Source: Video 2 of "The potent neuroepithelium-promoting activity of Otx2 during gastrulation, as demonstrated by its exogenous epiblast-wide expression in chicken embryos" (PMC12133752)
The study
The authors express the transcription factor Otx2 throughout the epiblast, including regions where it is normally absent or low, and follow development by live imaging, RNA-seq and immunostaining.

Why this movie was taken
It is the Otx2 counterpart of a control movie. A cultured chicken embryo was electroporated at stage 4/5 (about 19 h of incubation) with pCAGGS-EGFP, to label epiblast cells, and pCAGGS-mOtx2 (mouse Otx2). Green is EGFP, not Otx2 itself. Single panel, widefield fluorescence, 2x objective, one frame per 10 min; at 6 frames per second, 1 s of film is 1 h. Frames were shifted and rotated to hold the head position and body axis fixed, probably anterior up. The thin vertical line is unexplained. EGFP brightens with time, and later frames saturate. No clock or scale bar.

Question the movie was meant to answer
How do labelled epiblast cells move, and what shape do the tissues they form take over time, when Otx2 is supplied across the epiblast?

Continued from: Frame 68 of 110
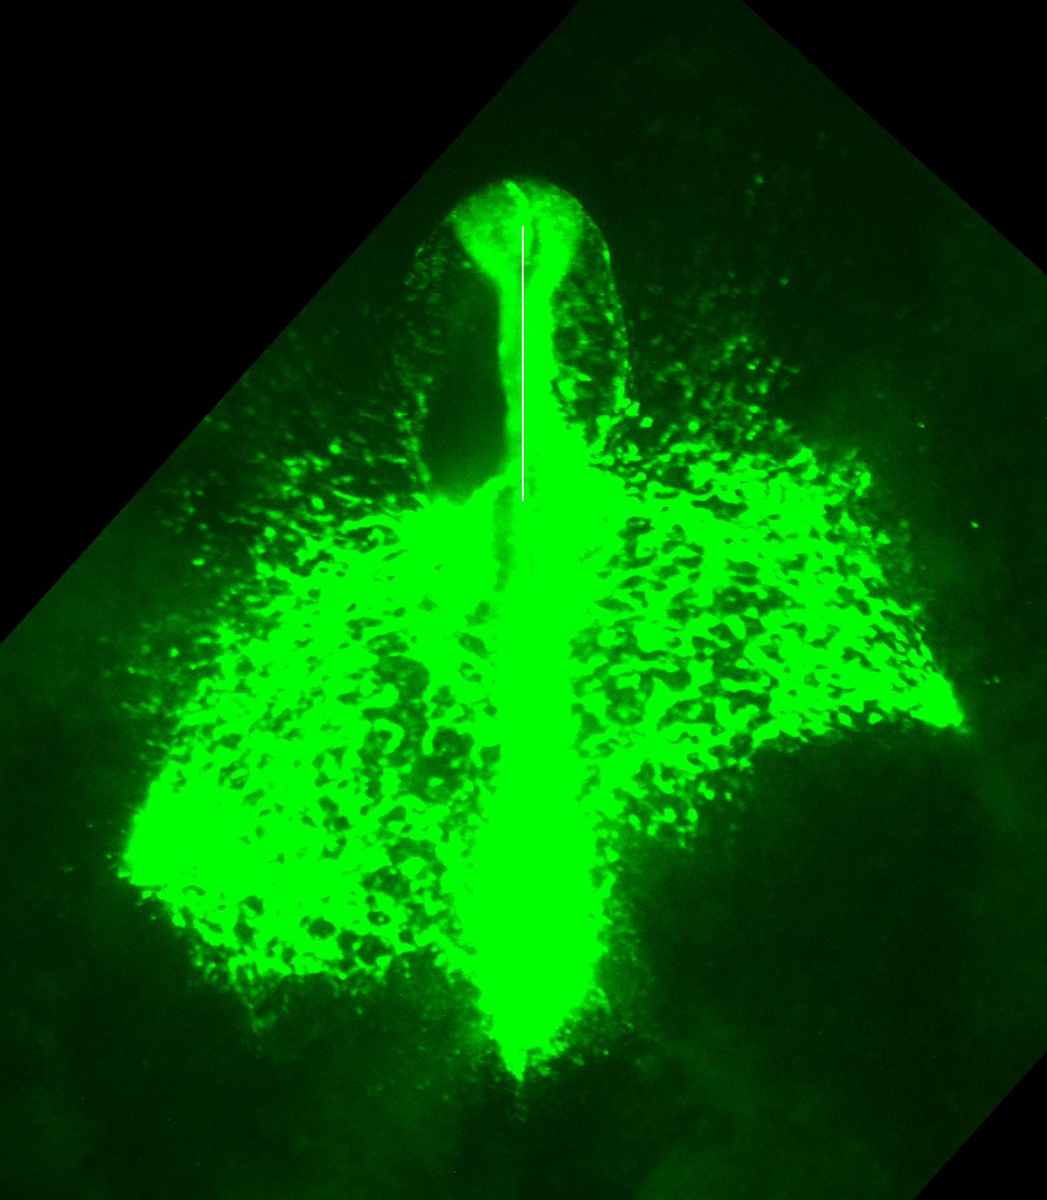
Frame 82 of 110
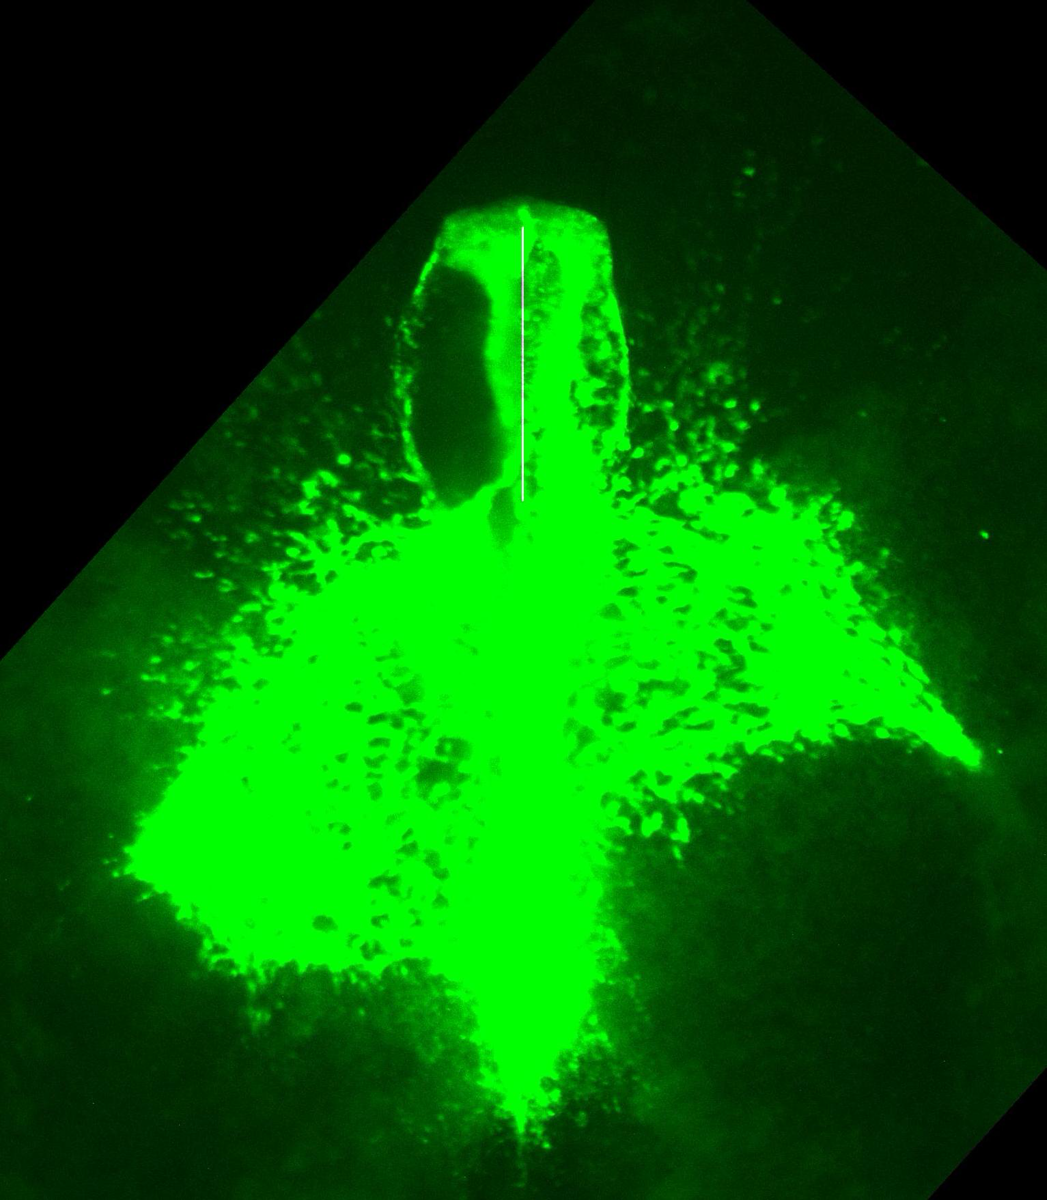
The brain is widening in two places: the forebrain is probably pushing out its optic vesicles, and the neural tissue behind it is probably opening as its two walls move apart. The bulb widens by about a third, and mostly in the second half of these 140 minutes its rounded front becomes broad and squared. Its corners now meet the contour of probable surface ectoderm on both sides, at least in projection. In normal embryos this contact precedes lens induction, but no lens placode is visible here.

The dim slit in the bulb becomes an oval and then, late in the interval, continues backward between the two bright sides as a mottled zone. The tissue behind the bulb widens by more than half, mainly toward the side opposite the large unlabelled gap. Brightening could thicken its outer edges but could not darken its middle. In two other Otx2 embryos filmed for this study, at least one of them less saturated, the walls likewise part from the front backward, which the authors describe as unzippering of a closed midbrain-hindbrain tube. That is the likeliest reading here, although widefield cannot exclude a swelling closed vesicle.

The head's base shifts backward, so the head fold probably keeps deepening, and the rear tip still retreats. One flank's corner is drawn outward and backward into a point while its front shoulder moves medially, suggesting local stretching; the other corner barely moves. Gaps filling in the flanks may be saturation rather than proliferation.

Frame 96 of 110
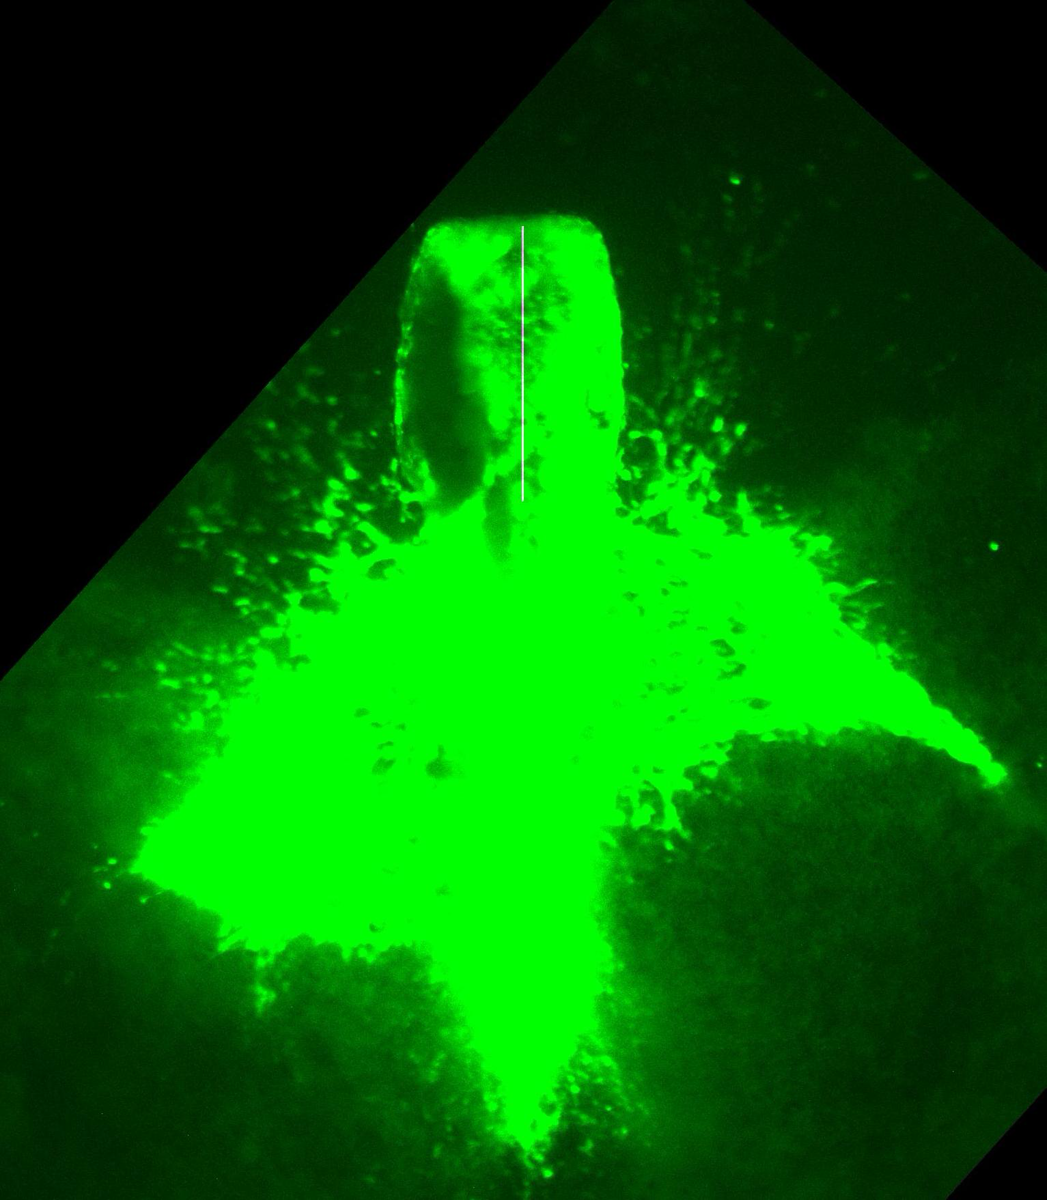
The brain behind the forebrain, probably midbrain and hindbrain, keeps spreading open. The dim, mottled zone that lay on one side of the midline widens across it and forms a wedge, broad toward the forebrain and narrow toward the trunk, with brighter tissue on both sides. EGFP brightens elsewhere, so glare cannot explain the dimming. On the side with the large unlabelled gap, the neural tissue's outer edge moves away from the midline, narrowing the gap by about a third. Walls unzipping from front to back would produce this wedge, and in another Otx2 embryo of the study a similar opening lengthens backward over about seven hours. A vesicle thinning as it expands remains possible. Some tilting of the head may add to the one-sided shift.

The forebrain front widens by only about 5 to 10% and moves slightly backward, so optic vesicle outgrowth has slowed in this view. Labelled cells beside the head's base still move backward and medially, consistent with a deepening head fold.

The rear tip blunts and retreats only about half as far as in the previous 140 minutes, so axial elongation is slowing again. One flank is still drawn outward into a finer point while the opposite corner hardly moves, so tension may be uneven. The control's head is solidly saturated by now, so it cannot show whether its brain opens.

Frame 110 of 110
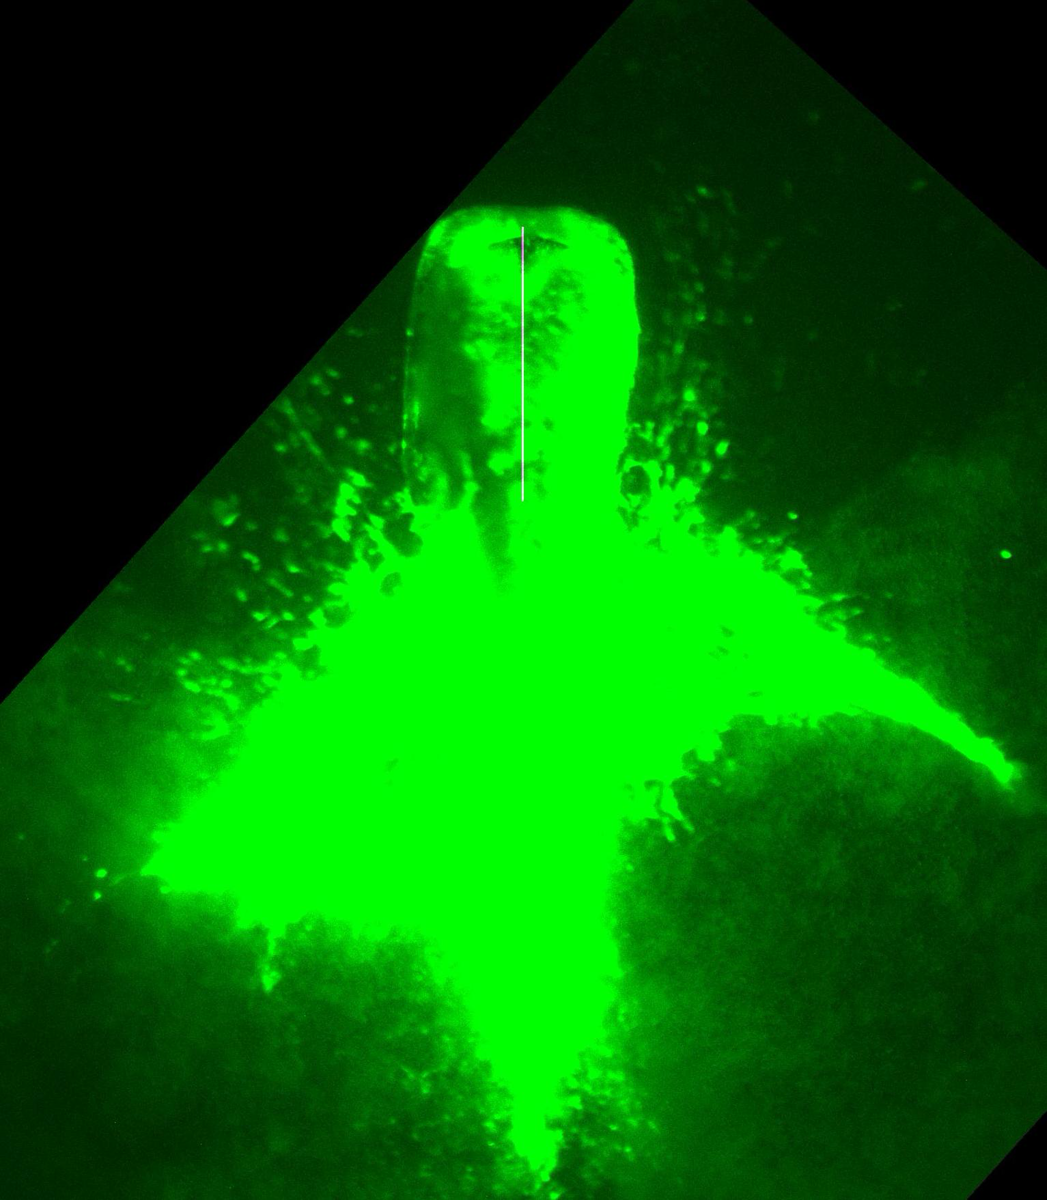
The forebrain is probably beginning to bend or fold at its front, while the opening brain behind it has nearly stopped spreading. A dark transverse crease appears across the front midline late in this interval and deepens, while the squared front broadens by about 10% and bulges slightly forward. A crease inside a thin rim would fit early head flexure, although a lumen coming into focus or a remnant of the anterior neuropore could look similar. The mottled zone between the brain walls keeps its place and widens only slightly, so the tissue stays broad rather than closing again.

On the side with the unlabelled gap, labelled strands progressively occupy its base. Probable sources are surface ectoderm drawn in by the deepening head fold, or emerging mesenchyme, including neural crest; out-of-focus glare may add to the filling. Labelled cells flanking the head still move medially and backward, supporting continued head-fold growth.

The rear tip retreats only modestly, so elongation remains slow. The flank tips keep nearly the same separation, but the pointed flank narrows. This embryo has formed a head and a narrow axis with Otx2 supplied, with a wide, probably opened midbrain-hindbrain region and slowed rearward growth. The study reports widening and slow extension for Otx2 embryos; the saturated control head leaves the first comparison open here.

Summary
The chick epiblast gathers its medial cells into a neural plate, which narrows, forms a head and then opens again behind the forebrain, while the flanks stay spread as a sheet. At the start, EGFP marks a tilted band of scattered cells. By about 1 h 50 min more cells are detectable; after a sudden initial stretch, probably settling, the sheet lengthens more than it widens. By about 4 h 10 min medial cells have converged into two axial bands, and the rear of the axial gap is retreating, probably with node regression. The bands touch or overlap along much of the head by about 6 h 30 min, and their front tips join before 8 h 50 min, as expected if the folds are closing. Between about 4 h 30 min and 7 h the rearward movement of midline cells falls to about a third of its rate. The forebrain then swells, probably forming optic vesicles, and is broad and squared by 13 h 30 min. A dim slit inside it, visible from about 11 h, extends backward as the brain walls probably part. By 18 h 10 min a transverse crease crosses the front, and the brain behind it remains wide.

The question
With Otx2 supplied, labelled medial cells converge on the midline and first extend along the axis. They form a long, narrow neural strip, and later the strip widens at midbrain-hindbrain level. Frames 12 to 54 show the convergence, frames 26 to 54 the slowing of extension, and frames 66 to 96 the change in the head. In the control movie the trunk plate is broader around a wider slot even when its head is more advanced, and midline cells behind the slot keep most of their speed until they leave the field near frame 40. Two other Otx2 embryos in the study also part their brain walls from front to back. These comparisons support the study's description of early spinal neural tube formation, slower trunk extension and a widened midbrain-hindbrain. The limits are that this is one embryo beside one control, matched only roughly in stage, that EGFP does not report Otx2 level, that widefield cannot show germ layer or fusion, and that saturation hides the late control head.

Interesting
1. A sparsely labelled round patch beside the axis in frame 12 may become the elongated gap beside the brain in frames 54 and 82. Epiblast neighbours may therefore move together with little mixing. Confidence is moderate to low, as deeper tissue or unlabelled ectoderm could produce the later gap. Photoconverting the patch's border and sectioning the head would test it.

2. Narrowing and lengthening come apart: the medial field keeps narrowing between frames 40 and 54 while rearward movement has dropped steeply. Otx2 may speed folding of the spinal cord plate yet hold back the posterior cells that drive elongation. The slowing is clear in tracked cells, and its cause is not shown. Matched controls filmed with a longer field, posterior-only Otx2 and Brachyury staining would help.

3. The brain closes and then appears to reopen behind the forebrain (frames 66 to 96). Otx2 may change the identity or adhesion of dorsal cells that should hold the roof together, or the vesicle may only be swelling. Confidence is moderate; the less saturated Otx2 movie supports reopening. Transverse sections and live imaging of membranes at the roof would decide.

4. One flank is drawn into a long point while the other stays broad (frames 82 to 110). Uneven tension or local attachment to the surrounding membrane could explain this. The shape is clear, the cause uncertain. Laser cuts and repeat embryos would separate force from culture effects.

